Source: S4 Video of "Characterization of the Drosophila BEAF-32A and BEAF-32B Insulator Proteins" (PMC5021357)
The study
BEAF-32A and BEAF-32B are two DNA-binding insulator proteins made from one gene; they differ only in their N-terminal parts, which contain the DNA-binding domain. The authors map how BEAF proteins interact, test which parts are essential in flies, and film fluorescently tagged versions in living Drosophila embryos.

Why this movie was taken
It is part of the description of where each BEAF form is during the cell cycle. A living syncytial embryo (nuclei dividing in a shared cytoplasm, before cellularization) expresses 32A fused to EGFP (green) from the endogenous BEAF promoter; the embryo also has a wild-type BEAF gene. Green reports only 32A; there is no separate marker for DNA, spindle or membranes. Single panel, confocal, 40x oil objective, 512 by 512 pixels. The printed clock runs from 0 to 2400 s over 121 frames, about 20 s apart. No scale bar is given.

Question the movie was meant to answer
Where is 32A-EGFP in interphase and through mitosis in a syncytial embryo, and how does its distribution change over time?

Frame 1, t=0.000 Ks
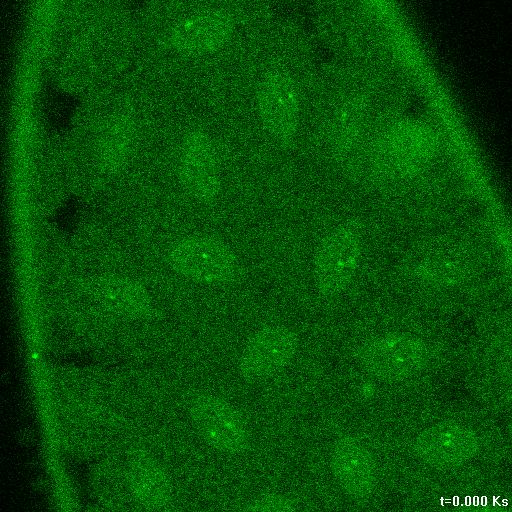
This early Drosophila embryo is a syncytium: its nuclei share one cytoplasm and divide almost in synchrony, within minutes, driven by maternally loaded proteins. BEAF-32A is one of two DNA-binding insulator proteins from the same gene. It differs from 32B in its N-terminal DNA-binding part, and in other work 32B, not 32A, is the form flies need. The 32A-EGFP here is probably largely maternal. The movie asks whether 32A stays on chromosomes, or leaves and returns, as the nuclei cycle.

The nuclei are probably in mitosis now, near metaphase. 32A-EGFP is spread through the cytoplasm and only slightly enriched in spindle-shaped domains that point in different directions, whereas interphase nuclei at this stage are usually round. Many domains hold one or two bright foci near the middle, and paired foci often lie across the long axis, as expected for loci on a metaphase plate. Most 32A therefore seems to be off the chromosomes, with a small fraction retained at a few sites, perhaps clustered binding sequences. Without a DNA or spindle marker, elongated interphase nuclei cannot be excluded; separation of the foci toward opposite poles would support metaphase. The wide spacing of the nuclei suggests one of the earlier cortical cycles, with more divisions to come.

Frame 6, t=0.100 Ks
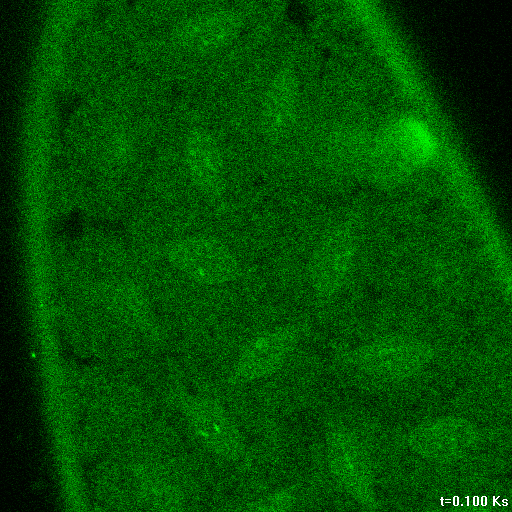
The spindle-shaped domains have become slightly longer, narrower and more pointed over 100 s, which strengthens the reading that these nuclei are in mitosis. The likely cause is maturing bipolar spindles, with 32A weakly concentrated in the spindle region, perhaps because the surrounding membranes and organelles exclude less of it there. Anaphase is not yet demonstrated: the foci, including a pair, still lie near the middle and across the long axis rather than moving toward opposite poles. About ten foci remain detectable among the domains from frame to frame, with no steady loss, so a small bound pool of 32A persists as the spindles mature. Individual foci blink in and out, probably because the focal plane shifts slightly: the embryo's outline also narrows.

Beside the embryo's edge, a diffuse patch brightens sharply in the last 20–40 s, while no mitotic domain does. It could be a 32A-rich body coming into focus, such as a polar body or an out-of-step nucleus, but this signal alone cannot identify it.

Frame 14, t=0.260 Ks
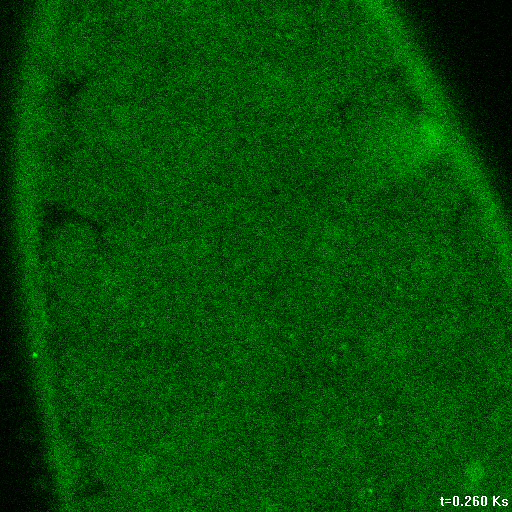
The nuclei have completed anaphase, which confirms the metaphase reading. Foci still near the middle of the spindle domains at 120 s are found at both ends by 140–160 s, often as matching pairs, as expected if sister chromatids each carry 32A to opposite poles. The domains lengthen by about half and narrow through 180 s, consistent with anaphase B spindle elongation. Centrosomes could also give polar pairs, but the earlier mid-spindle foci favour chromosomes.

From 200 s the spindle-region enrichment fades, leaving paired foci, and by 260 s most foci are faint or gone while 32A is nearly uniform in the cytoplasm. Spindle breakdown probably releases the weakly concentrated pool, though focus drift may hide some foci. A few small, faintly bright patches linger. They may be spindle remnants, or daughter nuclei that still hold some 32A: in another embryo of this study, where histone marks the chromosomes, newly separated daughters stay slightly richer in 32A than the cytoplasm for about a minute. Active import need not be involved. The patch at the embryo's edge dims gradually without dividing, so it is not behaving like these nuclei.

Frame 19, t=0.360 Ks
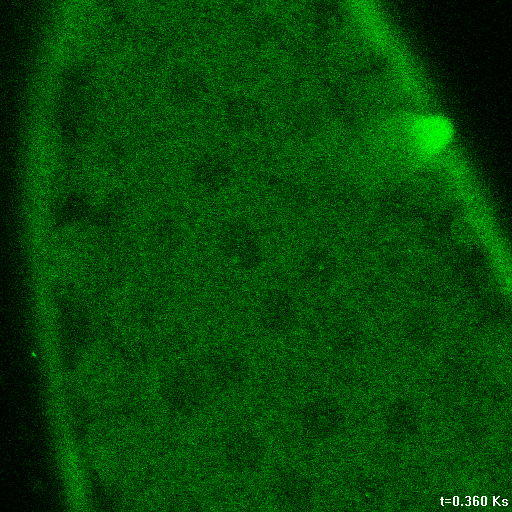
The daughter nuclei have probably re-formed, and for now they contain less 32A than the cytoplasm around them. Dark round bodies appear faintly by 300 s and are clear across the embryo by 320–340 s, when their signal is about four fifths of the cytoplasm's. The likely reason is that the nuclear envelope closes around decondensing chromosomes while most 32A is still outside and must be imported through new pores. In another embryo of this study with marked histone, bodies that darken in this way after mitosis coincide with the daughter nuclei, so yolk or vesicles are unlikely explanations. The last paired foci fade by 300 s, so the bound pool is then below detection or out of focus. The dark bodies keep about the same depth through 360 s, which gives no sign of refilling, but a faint 32A spot lies within at least one of them, so a little may be held at a chromosomal site.

The patch at the embryo's edge flares within 20–40 s into a large rounded body at the surface. Synthesis cannot act that fast; a body moving into focus or local cytoplasmic bulging is more likely.

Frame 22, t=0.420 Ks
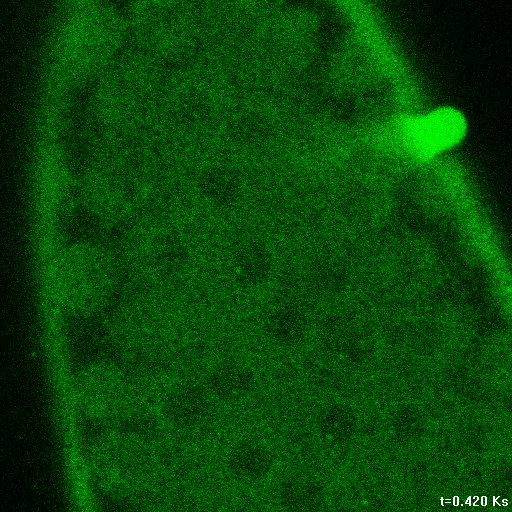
The daughter nuclei remain depleted of 32A-EGFP about 100 s after they first appeared dark, so any nuclear import has not matched the cytoplasmic level. Their signal slips slightly, to about three quarters of the cytoplasm's, and several lie in neighbouring pairs as expected of sisters. A small 32A spot stays in or beside the same dark body near the embryo's centre from 360 to 420 s despite drift, and fainter spots appear in or at the rim of a few other nuclei. A little 32A is therefore probably held at chromatin or nucleus-associated sites in early interphase, although most is excluded.

At the edge, the bright body pushes outward within 20 s, then creeps further as a smooth, structureless lobe joined to the interior by a broad base. This favours cytoplasm bulging out, perhaps under pressure through a weak spot in the embryo's covering, over a polar body or stray nucleus. Its excess brightness over ordinary cytoplasm remains unexplained, and it should not be read as mitotic 32A redistribution.

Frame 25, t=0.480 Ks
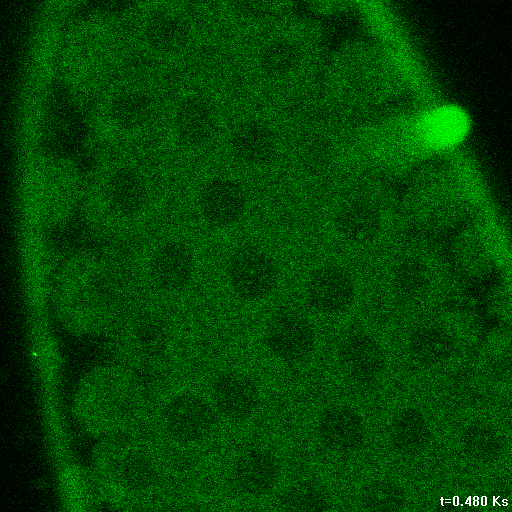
The daughter nuclei are now in interphase and still keep out most 32A-EGFP. Their signal falls from about three quarters to 0.7 of the cytoplasm's between 420 and 480 s, by when about twenty round, similarly sized and regularly spaced discs stand out. That regularity fits cortical nuclei. The discs widen by about a tenth, so the nuclei are probably swelling as their chromatin decondenses, and swelling would dilute whatever 32A they hold. The embryo's outline widens in the last 20 s, so a focal shift through their broader middles explains part of the gain in size and contrast.

Net import therefore remains low roughly three minutes after the nuclei first appeared dark. In other work BEAF forms multi-subunit complexes, which would be too large to diffuse through nuclear pores; slow active import or cytoplasmic retention is my guess. Small spots recur within or at the rim of several nuclei at 440–460 s but are not distinct at 480 s, so some focal 32A outlasts mitosis near detection level.

The surface lobe's tip barely advances, so its bulging has nearly stopped. Its inner part dims abruptly at 480 s, probably from the same focal shift.

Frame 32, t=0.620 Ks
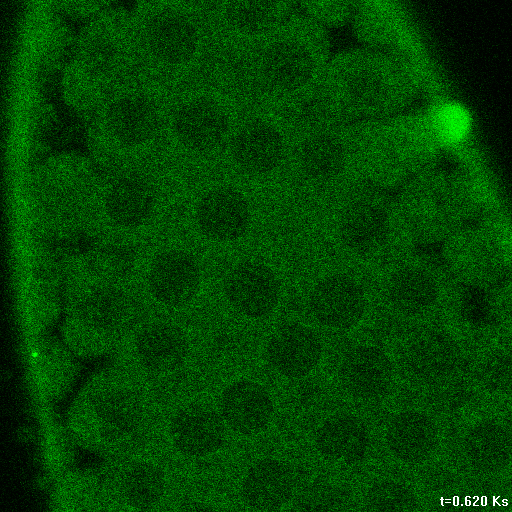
The nuclei are still in interphase and have not filled with 32A-EGFP; if anything they become emptier. The same discs can be followed throughout without dividing, and their signal falls to about two thirds of the cytoplasm's by 540 s and then holds, some five minutes after they first appeared dark. They widen by only about a twentieth, and the embryo's outline also broadens, so most of the swelling was earlier. Dilution by that swelling, with little import, probably explains the deeper exclusion. A few faint spots still occur within or at the rim of single nuclei around 540–600 s, so weak focal binding is not ruled out. The cytoplasmic signal also drops by about a tenth, perhaps partly through bleaching.

Along the embryo's margins the cytoplasm is rounded into domes, some containing a dark nucleus, and the clefts between them become clearer. These are probably cortical buds, which in other work form over nuclei through actin and microtubule organization; they place the embryo in a cortical cycle.

The surface lobe enlarges briefly by 500 s, then dims and shrinks, most clearly by 620 s. Its tip stays put, so loss of focus is likelier than retraction.

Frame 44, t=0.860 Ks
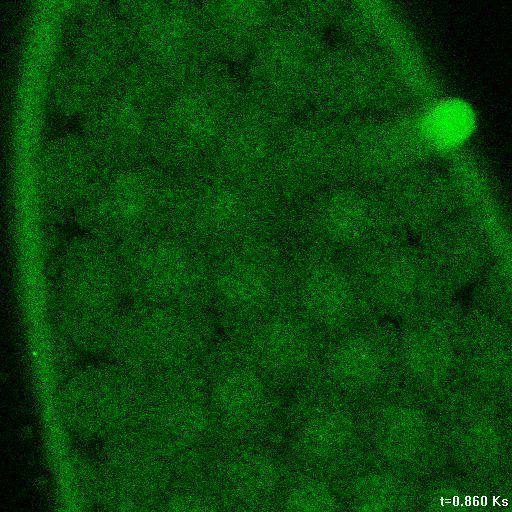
The nuclei are probably entering mitosis, and 32A-EGFP floods in as their envelopes become permeable. They still exclude it at 800 s and keep about three quarters of that contrast at 820 s. By 840 s they nearly match the cytoplasm, and by 860 s the same bodies are rounded and slightly brighter than their surroundings. This near-synchronous reversal takes about 40 s, after more than eight minutes of exclusion, which suggests that a barrier opened. The embryo's outline stays almost steady, so a focal shift does not explain it. In another embryo of this study with marked histone, the same switch coincides with chromosomes condensing and lining up. In other work, fly syncytial envelopes first break down near the spindle poles. Simple mixing would only equalize the signal, so the slight excess implies weak binding or more accessible volume among forming spindles, as in the opening mitosis. Spindle-shaped domains next would favour mitosis. Clear chromosomal foci are still rare.

Clefts between the marginal domes have narrowed, perhaps as the buds broaden against each other. The surface lobe fluctuates but ends larger, so lasting retraction now looks unlikely.

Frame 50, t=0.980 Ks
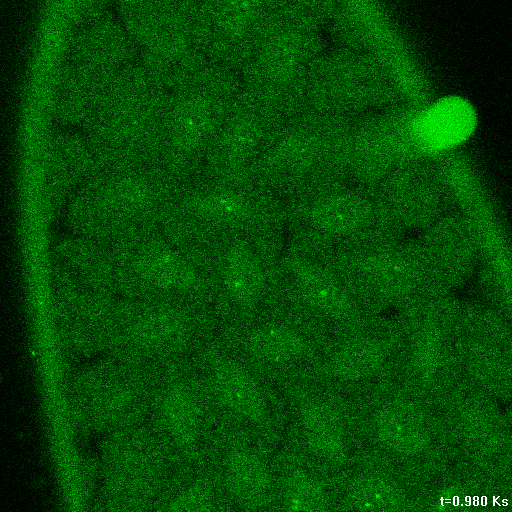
The nuclei are now in mitosis, which supports the reading that 32A-EGFP entered as their envelopes opened. The slightly 32A-rich round bodies gain one or two foci from 880 s, and from about 920 s many stretch into spindle-shaped domains, as in the opening mitosis. The foci stay near the middle through 980 s, and some pairs lie across the long axis, so these nuclei are probably in prometaphase to metaphase, with no anaphase yet. Their central position argues against centrosomes. Because the foci appear within 20–40 s of 32A entry, existing protein is probably binding clustered chromosomal sites as they become accessible, while most stays diffuse; chromosome condensation may also make these sites easier to see.

The 32A signal of the whole plane, cytoplasm included, is about a fifth higher than just before entry. Uptake from the cytoplasm at this level would dim it, so 32A, or the organelles that exclude it, is probably also redistributing between depths; new synthesis is unlikely in two minutes.

Metaphase recurs about 15 minutes after the first one. In other work the cycles before 10 take 9–10 minutes and later ones are successively longer (PMC3616919), so a later cortical cycle or a cool stage could explain this.

The surface lobe lengthens mostly at its base by 980 s, while its tip hardly advances.

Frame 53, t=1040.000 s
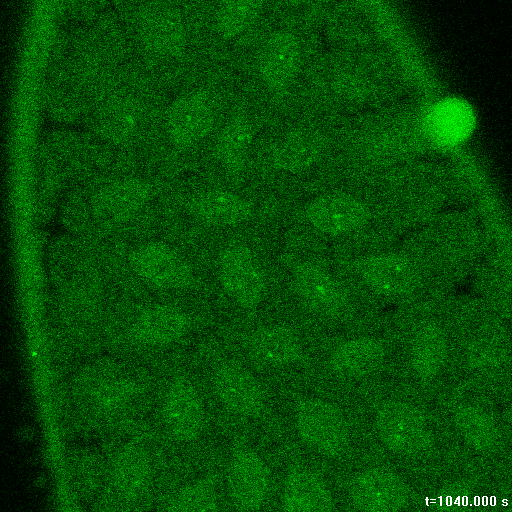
The nuclei are still held before anaphase, probably in metaphase, while their spindles hold a weak excess of 32A-EGFP. The spindle-shaped domains stay in place and remain broad through 1040 s. Their foci stay near the middle, and in one domain a pair keeps lying across the long axis throughout. No pair separates toward opposite poles, as expected if sister chromatids are still joined and anaphase has not been triggered.

The foci have now persisted for over two minutes, so a small 32A fraction stays associated with mitotic chromosomes at a few sites, though individual molecules may still exchange. The domains stand out more clearly at 1040 s, but the embryo's outline widens in the same 20 s, so a focal shift through the spindles' middles explains this better than new 32A recruitment.

The surface lobe abruptly loses its elongated base at that moment while its tip stays put. This also fits refocusing, so retraction or pinching off cannot be inferred.

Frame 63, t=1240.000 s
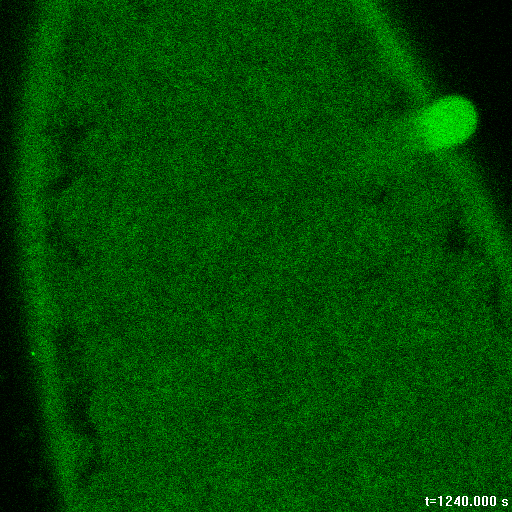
The nuclei have completed anaphase, and 32A-EGFP has again become nearly uniform in the cytoplasm. Anaphase begins between 1040 and 1080 s. In a domain near the surface lobe, central foci split along the long axis, sit farther apart by 1100 s and reach opposite ends by 1140 s, so segregating chromosomes carry a small bound 32A pool. The domains meanwhile stretch into narrow rods, consistent with spindle elongation. Nuclei toward the embryo's narrow end elongate slightly ahead of many farther away, which suggests a mitotic wave, probably of cell-cycle regulators spreading through the shared cytoplasm.

Spindle enrichment and foci fade by 1180–1200 s and are essentially gone at 1240 s. This repeats the first mitosis, so cell-cycle control is likelier than focus drift alone, although the embryo's narrower outline suggests drift contributes. Re-formed nuclei that exclude 32A are not visible yet. The surface lobe's base lengthens again while its tip barely moves, probably a focal effect.

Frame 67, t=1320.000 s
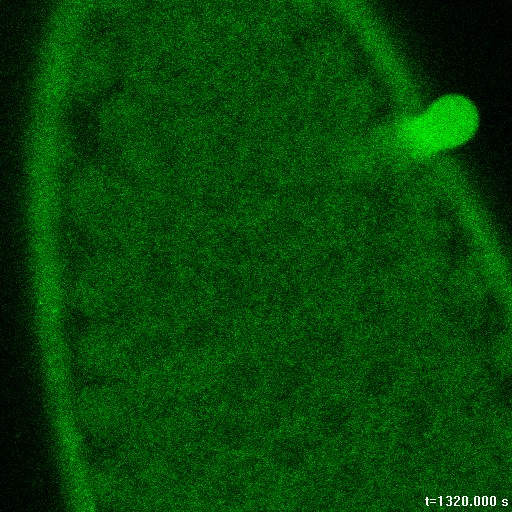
The nuclei have probably passed through telophase into very early interphase, and their daughters again begin to exclude 32A-EGFP while it stays almost uniform elsewhere, with no clear spindles and almost no foci. From about 1260–1280 s small dark patches appear in the cytoplasm, most clearly away from the narrow end; many hold their positions through 1320 s apart from slow drift, some in neighbouring pairs as expected of sisters. They are probably daughter nuclei whose newly closed envelopes shut out 32A. Their delay of about two minutes after chromosomes reached the poles resembles that of the first mitosis, although their contrast is much lower. Smaller nuclei or a plane that only grazes them could explain this, and the embryo's narrowing outline favours at least some focal drift.

Along one margin, the cytoplasm appears more rounded into domes separated by clefts by 1300–1320 s. Cortical buds may be re-forming around daughter nuclei, although the same drift could reveal existing ones.

The surface lobe's base lengthens abruptly at 1300 s while its tip stays put, again best explained by refocusing rather than fresh outflow.

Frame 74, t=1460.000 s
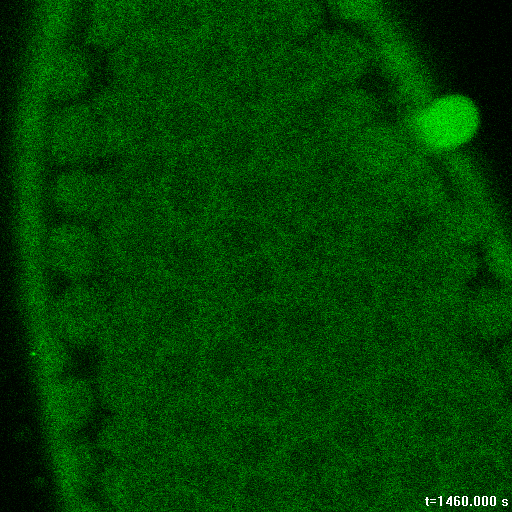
The daughter nuclei are in early interphase, and the cortex above them is probably bulging into buds again. Between 1340 and 1440 s the cytoplasm along both margins rounds up into a row of domes separated by deepening clefts that lack 32A-EGFP. The domes sharpen step by step while the embryo's outline and the surface lobe stay fairly steady, so real bud growth is likelier than the focal drift I allowed for earlier. In other work, each nucleus's centrosomes organize the actin cap that pushes up such a bud.

Deeper in, small round dark patches become easier to see by 1460 s. They fit daughter nuclei that again exclude 32A, smaller and more numerous than in the last interphase, but their contrast is low. No chromosomal foci are visible, so binding remains below detection.

At 1460 s the embryo's outline widens and the lobe loses its base within 20 s while its tip stays put, another focal shift that also helps reveal the nuclei.

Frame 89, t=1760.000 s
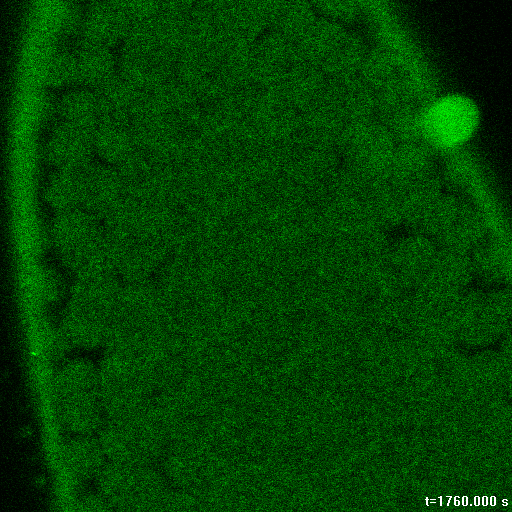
The nuclei are probably still in a long interphase, with most 32A-EGFP in the cytoplasm while the cortical buds fill out and press against each other. The domes along the margins are sharpest around 1520–1560 s, and nuclei that exclude 32A can still be made out, at about 0.7 of their spacing in the previous interphase, as expected after one doubling. From 1600 s the buds broaden and their clefts shrink to short slits, as happened before the last mitosis. Short clefts also appear farther from the margin, probably where the focal plane grazes more buds.

The dark nuclei deeper in fade between about 1540 and 1640 s, last toward the narrow end, and are hard to find by 1760 s. Envelope opening could do this, but no slightly bright bodies, spindle-shaped domains or foci follow. The embryo's outline changes little while they fade, so a simple shift of plane is not well supported; the nuclei may move in depth relative to it, or 32A may slowly enter. In another embryo of this study, nuclei still excluded 32A late in a similarly long interphase, so full entry should not be assumed. About 700 s have passed since anaphase began, roughly when 32A re-entered last time, so the absence of clear entry may mean this cycle is longer, as in later syncytial cycles.

The surface lobe's base lengthens, then vanishes by 1760 s with its tip fixed, again refocusing.

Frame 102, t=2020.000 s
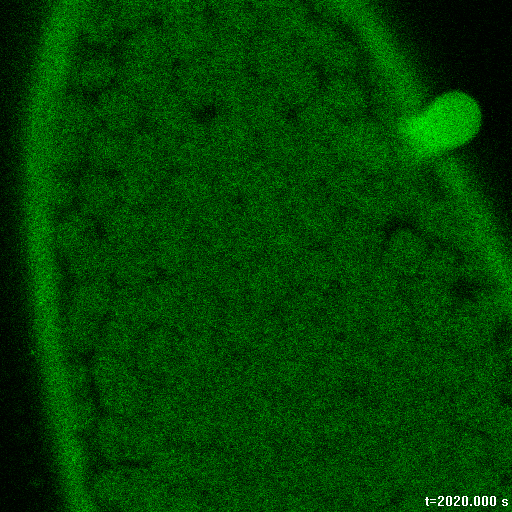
The buds hold their broad, closely packed form until about 1980 s, and their interiors look no darker than the cytoplasm around them. Nuclei that exclude 32A-EGFP are therefore not resolved, either because they lie outside this plane or because the difference in 32A has become too small to see. No spindle-shaped domains, 32A-rich bodies, foci or separating pairs are visible, so there is no evidence of mitosis although about 920 s, the previous interval between anaphases, have passed. The present cycle is probably longer.

By 2020 s the cytoplasm becomes mottled with small dark gaps, and smaller rounded units appear inside the margins. These units are spaced nearly as widely as the nuclei were at the start of this interphase, much wider than after another doubling, so they fit one bud per existing nucleus rather than newly divided buds. The embryo's outline narrows and the surface lobe's base lengthens within the same 40 s, so a plane grazing more clefts best explains their appearance. The dark gaps are irregular, more like clefts than round nuclei. Most 32A evidently remains diffuse in the cytoplasm.

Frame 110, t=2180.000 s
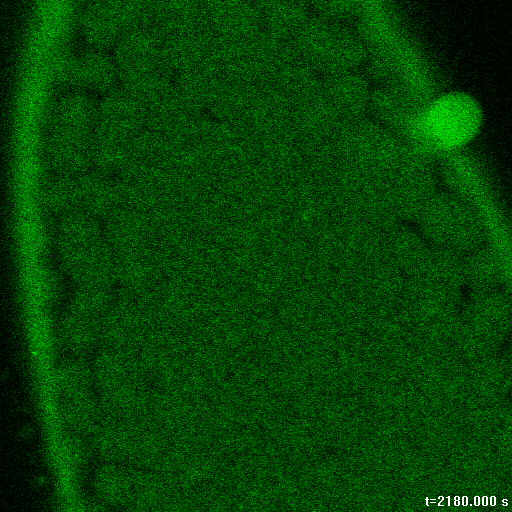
The cortical buds are rounding up and separating again, while 32A-EGFP stays diffuse in their cytoplasm. Between 2040 and 2120 s the fine mottling along one margin gives way to larger rounded domes bounded by short clefts, and these stay recognizable through 2180 s. Most of this happens before the embryo's outline clearly widens, so real reshaping by the cortical actin and membrane probably contributes. At least one dome is elongated along the margin and slightly waisted; two overlapping buds would look like this, and nothing shows a bud splitting around daughter nuclei.

The units in the interior keep the spacing they had at about 2020 s, so there is no sign that nuclei have doubled. No dark nuclei, 32A-rich bodies, spindle-shaped domains or foci appear. The nuclei are most simply still in interphase, with their 32A level too close to the cytoplasm's, or their depth too far from this plane, to be seen.

The surface lobe loses its base by 2180 s as the outline widens and its tip holds, again refocusing.

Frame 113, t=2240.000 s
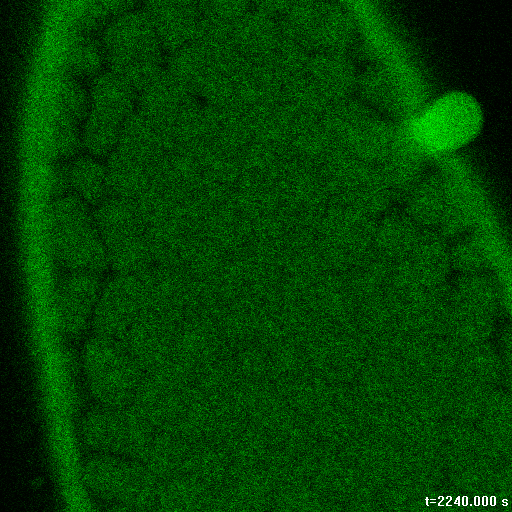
The cortical buds stay separated, and the furrows around them become easier to trace, while 32A-EGFP remains diffuse in their cytoplasm. Several clefts along one margin keep their positions through 2240 s, and no bud visibly splits in two.

The clefts sharpen modestly by 2220 s, so the furrows may really be deepening as actin and membrane draw in between buds. By 2240 s they join into thin dark lines that enclose a second row of rounded units further in. That last step coincides with a narrower embryo outline and a longer base on the surface lobe, whose tip holds, so the plane has probably shifted to graze more of the cortex rather than new buds having formed within 20 s.

The bud interiors show no dark nuclei, 32A-rich bodies, spindle-shaped domains or foci, even at 2200–2220 s when the outline is about as wide as when excluded nuclei were obvious in the earlier interphase. The nuclei may therefore differ little from the cytoplasm in 32A, or lie at another depth; nothing yet shows mitotic entry.

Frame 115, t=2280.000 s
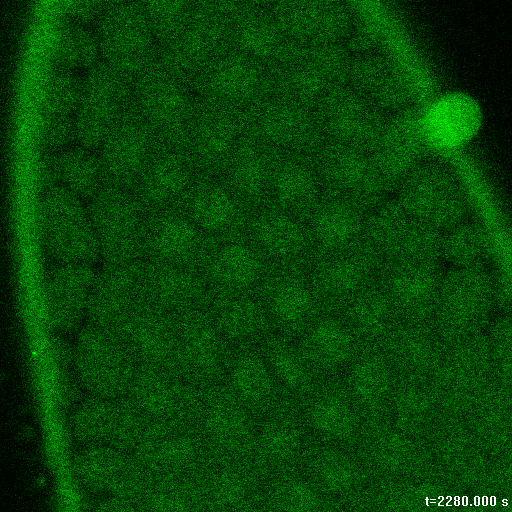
The nuclei have probably begun a third mitotic entry, and they now hold slightly more 32A-EGFP than the cytoplasm around them. At 2240 s the interior is even; a faint excess appears at 2260 s and about triples by 2280 s, when a few dozen soft, rounded bodies of similar size are spaced across the embryo. The embryo's outline widens and the surface lobe loses its base at 2280 s while its tip holds, so sharper focus helps. However, the excess begins before that shift and was absent at 2220 s in a similarly broad section, so 32A most likely entered within these 40 s.

This repeats the speed and near-synchrony of the change at 840–860 s, so the nuclear envelopes have probably opened for a third mitosis. It comes about 24 minutes after the previous entry, consistent with lengthening syncytial cycles. The bodies are spaced much as the nuclei were early in this interphase, so no division was missed in between. Rapid nuclear import, or cytoplasmic islands between buds, could look similar. Spindle shapes and central foci, not yet clear, would support mitosis.

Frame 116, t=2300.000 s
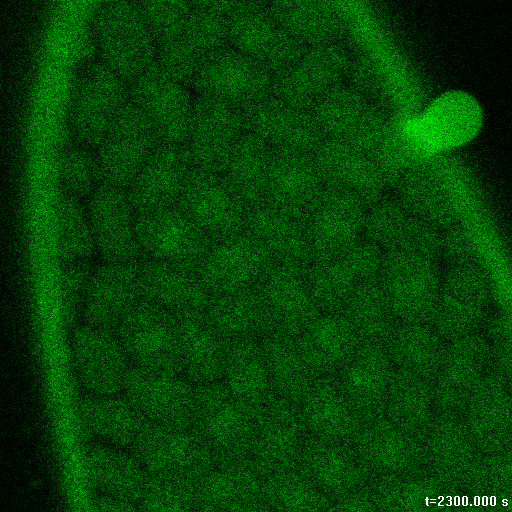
The nuclei probably still hold a slight excess of 32A-EGFP, consistent with envelopes that have opened but spindles that have not yet taken shape. Many of the soft, rounded bodies seen at 2280 s remain at nearly the same positions, although the plane has shifted again: the embryo's outline narrows and the surface lobe regains its base while its tip holds. Their survival through this shift makes a one-frame artefact unlikely.

The clefts between buds become clearer, and several bodies lie inside the units they enclose. This weakens my suggestion of cytoplasmic islands between buds, though toward the margins a brighter bud centre could simply be thicker cytoplasm rather than a nucleus. The clefts probably sharpen because the plane grazes the furrows, not because they deepened within 20 s.

One or two bodies show a brighter grainy spot, perhaps 32A beginning to collect at chromosomal sites, but these barely exceed the noise. No spindle shapes or separating pairs are visible, so a third mitosis remains probable, not shown.

